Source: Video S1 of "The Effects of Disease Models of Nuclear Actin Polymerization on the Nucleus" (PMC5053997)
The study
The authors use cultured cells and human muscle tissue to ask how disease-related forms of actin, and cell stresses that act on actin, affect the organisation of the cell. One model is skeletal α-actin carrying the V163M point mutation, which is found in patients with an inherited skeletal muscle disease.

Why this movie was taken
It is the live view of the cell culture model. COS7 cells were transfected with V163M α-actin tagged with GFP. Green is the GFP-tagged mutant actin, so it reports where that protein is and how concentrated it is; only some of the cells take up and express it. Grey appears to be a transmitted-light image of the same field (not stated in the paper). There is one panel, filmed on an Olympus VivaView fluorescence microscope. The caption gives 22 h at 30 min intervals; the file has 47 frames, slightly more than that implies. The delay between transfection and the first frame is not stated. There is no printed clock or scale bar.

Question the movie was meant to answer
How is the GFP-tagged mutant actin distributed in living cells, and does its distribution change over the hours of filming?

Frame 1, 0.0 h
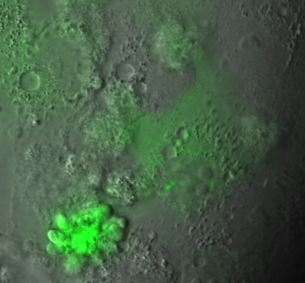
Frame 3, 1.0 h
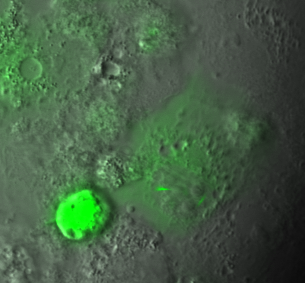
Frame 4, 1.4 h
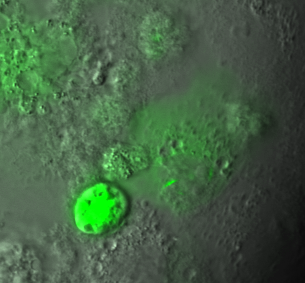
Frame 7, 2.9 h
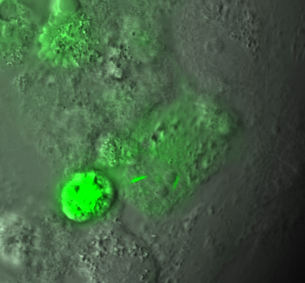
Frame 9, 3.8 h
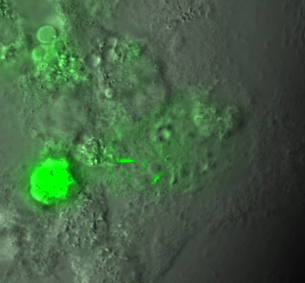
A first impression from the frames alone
Seeding is over before filming: four rods elongate together for about 19 h and no fifth appears. Frames: two short rods and two faint specks at 0 h become two long rods, a cross-arm and a spindle. All four lengthen several-fold, and no fifth rod, merger or breakage is seen. Inference: new seeds are rare while existing ends keep capturing actin, as expected if the soluble mutant pool sits above the concentration for elongation but below that for nucleation. Four fixed seeds then set the final pattern. A brief early nucleation burst, or pre-existing nuclear sites that are all occupied, would look the same.

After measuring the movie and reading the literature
Four nuclear actin rods grow, no fifth seen
In the one filmed nucleus that held rods of a disease form of actin, all four rods visible at the end could be traced back to specks at the start, and they lengthened for most of 22 hours with no new rod seen, although much of the nucleus became hard to check late on.

Some patients with a muscle disease carry the V163M form of actin, which builds rods inside the nucleus. Does a nucleus keep starting rods, or only lengthen those it has? This movie offers one rod-bearing nucleus, so everything below has n = 1, and there is no second movie.

In that nucleus the observation holds, with limits. The first frame already shows two short rods (A, B) and two faint specks (C, D), above local noise. C and D keep their sides of the A-B axis until frame 9, when they become clear, and then become the cross-arm and the spindle. Both are lost in a few early frames, so identity is strongly supported, not proved. All four lengthen 3.5-5.3-fold, and a straight line fits better than an exponential in 4 of 4 rods to 16 h. B stops near 16-18 h and bends; C and D are ambiguous after that. About 16 h of joint growth is safer than 19 h.

No fifth rod was seen, but this negative has holes. Artificial spindles of peak 35 were recovered in 80-100% of trials to frame 42 and 68-85% afterwards. Spindles as faint as C and D at the start were recovered erratically, and rod masks hide 65-84% of the hull around the rods. One weak spot in frames 28 and 30 never became a visible rod. A new rod that brightened as C and D did, in plane and clear of the others, should have been noticed before the last hours.

The mechanism is untested. Linear lengthening without visible seeding fits nucleation-limited growth, and purified Dictyostelium rods do add actin. Two measurements went against a simple shared, steady pool: by half-maximum the larger rods grow faster than the smaller (1.7 against 1.1 px/h), and the off-rod nuclear signal dips mid-film and recovers. An early burst with dwindling supply, or fixed occupied sites, remain possible, and the two-threshold statement is inference.

The source paper reports that filaments grow with time and are restricted by the periphery. Its fixed cells and patient tissue carry no count over time (Figures 4 and 5). Elsewhere, Dictyostelium needles coalesce, neuronal rods increase in number, and fixed fly nuclei can hold fewer, longer rods. What is left as new is a rod count and length curves for one nucleus: real, modest and of a textbook kind.

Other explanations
1. Early nucleation burst, then falling supply. FOR: off-rod and ring signals fall to frames 28-38. AGAINST: rods keep lengthening over that time; signals partly recover. About 0.25.
2. Missed rods: hidden under A-D, out of focus, or as faint as C and D at the start. FOR: 65-84% of the hull is masked and peak-20 recovery is poor in some frames. AGAINST: peak-35 recovery is 80-100% to frame 42, and C and D themselves became clear within about 4 h. About 0.15.
3. Fixed nucleation sites, all occupied. Nothing marks such sites; not excluded. About 0.1.
4. Apparent growth from tilt, saturation or display scaling. AGAINST: all four rods lengthen by fixed threshold, half-maximum and hand tracing; rod A also lengthens as a dark bar in the red channel over frames 1-12, though that channel comes from the same composite. FOR: A and B approach saturation, so absolute rates depend on the measure. Below 0.05 for the growth itself.
5. Fusion of many smaller seeds. Not seen; an earlier phase was not filmed. Below 0.05 within the window.

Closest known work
- PMC5053997 (source, text read, Figures 4 and 5 opened): nearest. Same movie; reports growth and the peripheral limit. What is left: the number of rods over time and their length curves in this nucleus.
- PMC5225641 (Results opened): live Dictyostelium nuclear rods; purified rods template actin. Differs: needles coalesce into one bar within an hour, DMSO stress, cofilin rods.
- PMC12006845 (excerpts opened): fixed Drosophila nurse cells; loss of dCOX1 gives fewer but longer GFP-actin rods, possibly by joining. Differs: no tracking.
- PMC4110419 (excerpts opened): NLS-actin nuclear filaments, live observation of mitosis; proposes Arp3 aids nucleation. No seed count over time in the passages read.
- PMC3877059 (excerpts opened): neuronal cofilin rods increase in number over 2 h with wild-type cofilin. Opposite behaviour, other system.
- PMC8635511 (excerpts opened): live cytoplasmic cofilin rods in Dictyostelium; other compartment.
- PMC2657152, PMC1779783 (excerpts opened): V163M or V163L nuclear rods/aggregates; no time-lapse in the passages read.
Domazetovska 2007 and Serebryannyy 2016b, cited by the source, were not found in my searches and not read; a prior report there is not excluded.

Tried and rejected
- Whole-window blob detector: failed its injection test late because rods inflate the noise; replaced by masked versions.
- Equal growth rates as evidence for one shared pool: dropped, because half-maximum rates differ between large and small rods.
- Flat nuclear signal as evidence for a constant pool: dropped, because it dips and recovers.
- Rod fluorescence as mass: rises about ninefold to frame 26 then flattens, but A and B are near saturation.
- Registered averages for a faint persistent fifth rod: none seen, without an injection test of their own.
- Residual detections: those in frames 24 and 32 of a check lie on D where my hand line was slightly off; the rest are small single-frame spots, apart from the frame 28/30 spot.
- Repeated frames: every frame differs from the last.
- Neighbouring cells as replicates: bright, blebbing or diffuse GFP without countable nuclear rods.

